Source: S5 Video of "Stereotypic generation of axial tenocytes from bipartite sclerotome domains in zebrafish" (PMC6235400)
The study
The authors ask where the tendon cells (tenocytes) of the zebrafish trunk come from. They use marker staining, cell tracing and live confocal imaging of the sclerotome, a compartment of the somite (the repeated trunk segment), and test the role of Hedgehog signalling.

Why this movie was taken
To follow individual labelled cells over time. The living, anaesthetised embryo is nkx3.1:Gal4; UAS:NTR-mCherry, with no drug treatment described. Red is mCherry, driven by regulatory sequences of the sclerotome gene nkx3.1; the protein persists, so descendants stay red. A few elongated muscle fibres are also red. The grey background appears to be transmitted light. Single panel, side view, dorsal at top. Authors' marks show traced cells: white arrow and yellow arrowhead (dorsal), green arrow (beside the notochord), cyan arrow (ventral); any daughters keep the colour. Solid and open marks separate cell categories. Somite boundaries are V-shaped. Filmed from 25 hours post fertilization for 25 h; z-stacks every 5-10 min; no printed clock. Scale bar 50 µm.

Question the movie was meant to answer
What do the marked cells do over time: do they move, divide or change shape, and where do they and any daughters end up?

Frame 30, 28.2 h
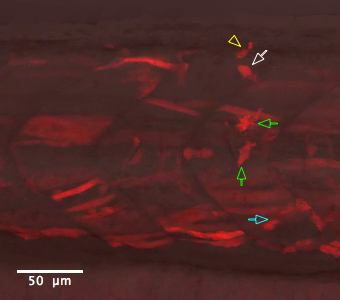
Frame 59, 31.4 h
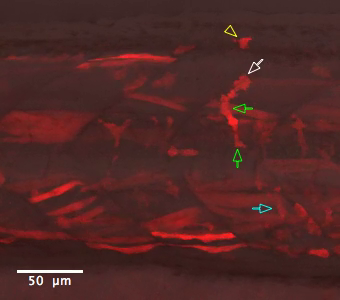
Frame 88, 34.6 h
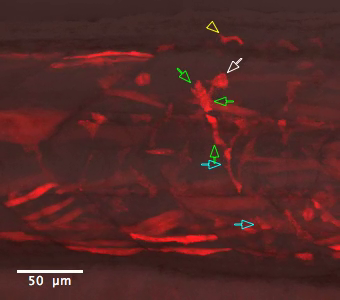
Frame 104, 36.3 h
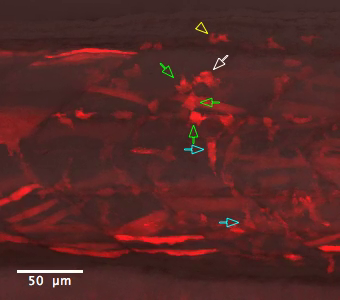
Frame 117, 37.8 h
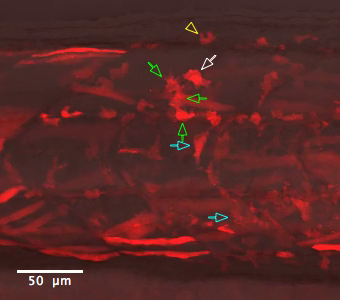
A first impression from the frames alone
Many climbing cells stop at one dorsoventral level and build a straight longitudinal row, which other cells cross. Seen: from about 34.6 h compact bright cells collect at a single level just dorsal to the notochord, and by 37-50 h form a nearly straight dashed row along the body axis. The lower green cell stops there and divides along the row, and its daughters stay side by side for about 10 h. An unmarked branched cell in the next anterior segment climbs, spreads a T-shaped front near this level at about 30.6-32 h and joins the row. The upper green cell lingers near the same level at about 27-30 h before reaching further dorsally onto the boundary. Row cells of the green lineage keep open marks. Inference: the notochord-neural tube interface may be a stopping or choice point, where crossing leads to the dorsal boundary and staying gives another fibroblast type. The notes say 'dorsal to the notochord' but never describe the shared line.

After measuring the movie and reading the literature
Cells line the groove above the notochord
In one fish embryo, cells that leave the lower body segments gather in a straight line where the spinal cord meets the rod beneath it, most likely because they fill a gap there; passing that line did not decide whether a followed cell's offspring became tendon.

First, what could not be tested: a stopping or choice point needs depth, many tracked cells, dwell times and fate markers, and this projected movie of one embryo has none. The small count available goes against the crossing half of the idea. In the one green lineage, 4 of 6 final descendants lie dorsal of the line and only 2 of those 4 are marked as tenocytes. Two cyan descendants become tenocytes without passing it. The 2 descendants on the line do stay open-marked.

The row itself is real. Sclerotome cells come to lie in a narrow longitudinal band, about 6-8 µm thick, that reaches across the field by 41 h and stays just above the dorsal notochord edge as the embryo drifts. Occupancy rises from 0.06 at 31 h to 0.35 at 38 h and 0.74 at 50 h. It beats every one of 200 vertical reshuffles at eight of thirteen tested times from 34.6 h, starting at 37.8 h; at 34.6, 36.3, 42.6, 46.1 and 50 h it does not clearly do so. So the reader's start of 34.6 h is too early for a row. The lower green cell reaches the level at about 35 h, divides along it, and its daughters stay for the rest of the movie; the T-shaped cell joins. The upper green cell slows there, but this is one cell followed by the authors' arrows.

The likeliest meaning is anatomical. A second row forms at the ventral notochord edge. The paper's cross-section shows red cells filling the wedge between spinal cord and notochord, and its depth-coded image puts the dorsal row at one deep level. A groove seen from the side is a line. That anatomy alone, rather than a signal, fixes the level is inferred.

The row recurs in the control Kaede movie. In cyclopamine it is missing, but cells there never leave their source, so this says nothing about stopping.

The source paper pictures the row in Figs 1D, 1E, 3, 6A and S2C and states that four green descendants occupy the space between notochord, muscle and spinal cord; Fig 7 adds nothing on it. Later papers describe the same space and a Pdgfab cue around the notochord. What is left is a measured timing: dorsal before ventral in the anterior half of the field, but not reliably in the posterior half. I score the finding low.

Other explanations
1. Stop or choice point at which crossing gives tendon and staying gives another fibroblast (first reader). About 8%. Tests it needs: many-cell 3D tracking, dwell time against fate, markers; none can be run on this 2D movie. The small count available goes against the crossing half: in the one green lineage with solid and open marks, 4 of 6 final descendants lie dorsal of the line, and only 2 of those 4 are marked tenocytes; the other 2 are open-marked about 10-20 µm dorsal of it. Two cyan descendants are solid-marked without passing it, and 21 of 85 tenocytes of notochord-associated origin sit at the MTJ tip. For it: 2 of 2 descendants on the line are open-marked, and one upper cell slows there.
2. Chance alignment of unrelated depths. About 3%: opposed by S2C, Fig 3C and the null at most times from 37.8 h.
3. Row of neural crest or vessel cells. About 2%: Kaede cells from one ventral somite make the row. Perivascular fate of some cells is not testable here.

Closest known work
Nearest: PMC6235400 (source, opened in passages and figures above): same cells, same row in pictures, same location for the open-marked cells. Left as new: only measurement of the line and of its timing.
PMC7644104 (opened, passages): same reporter; sclerotome cells populate the space between muscle, spinal cord and notochord even without intersegmental vessels, and lineages give interstitial and perivascular cells. No row measured.
PMC12425304 (opened, passages): Pdgfab attracts Pdgfra-positive sclerotome cells to surround the notochord, under Hh control; the notochord is called their final destination. Offers a mechanism for gathering, not a shown cause of this line.
PMC5962341, PMC10200950: search abstracts only, not opened.

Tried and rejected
Chance alignment (reshuffling, angle scan, depth-coded figure); drift; saturation; repeated frames. Crossing as predictor of tendon: 2 of 4 crossers in one lineage are not tenocytes. Dorsal-before-ventral as a general order: fails or ties in the posterior half and weakens at threshold 80. Threshold 80 is itself confounded dorsally by faint muscle fibres (0.35 at 31.4 h), and the ventral level by bright fibres in the first quarter. S4 not counted. Arrow tips are proxies; no independent many-cell tracking was done, so 'many cells stop' rests on band occupancy plus two cells followed by eye or arrow (lower green and the T-shaped cell).

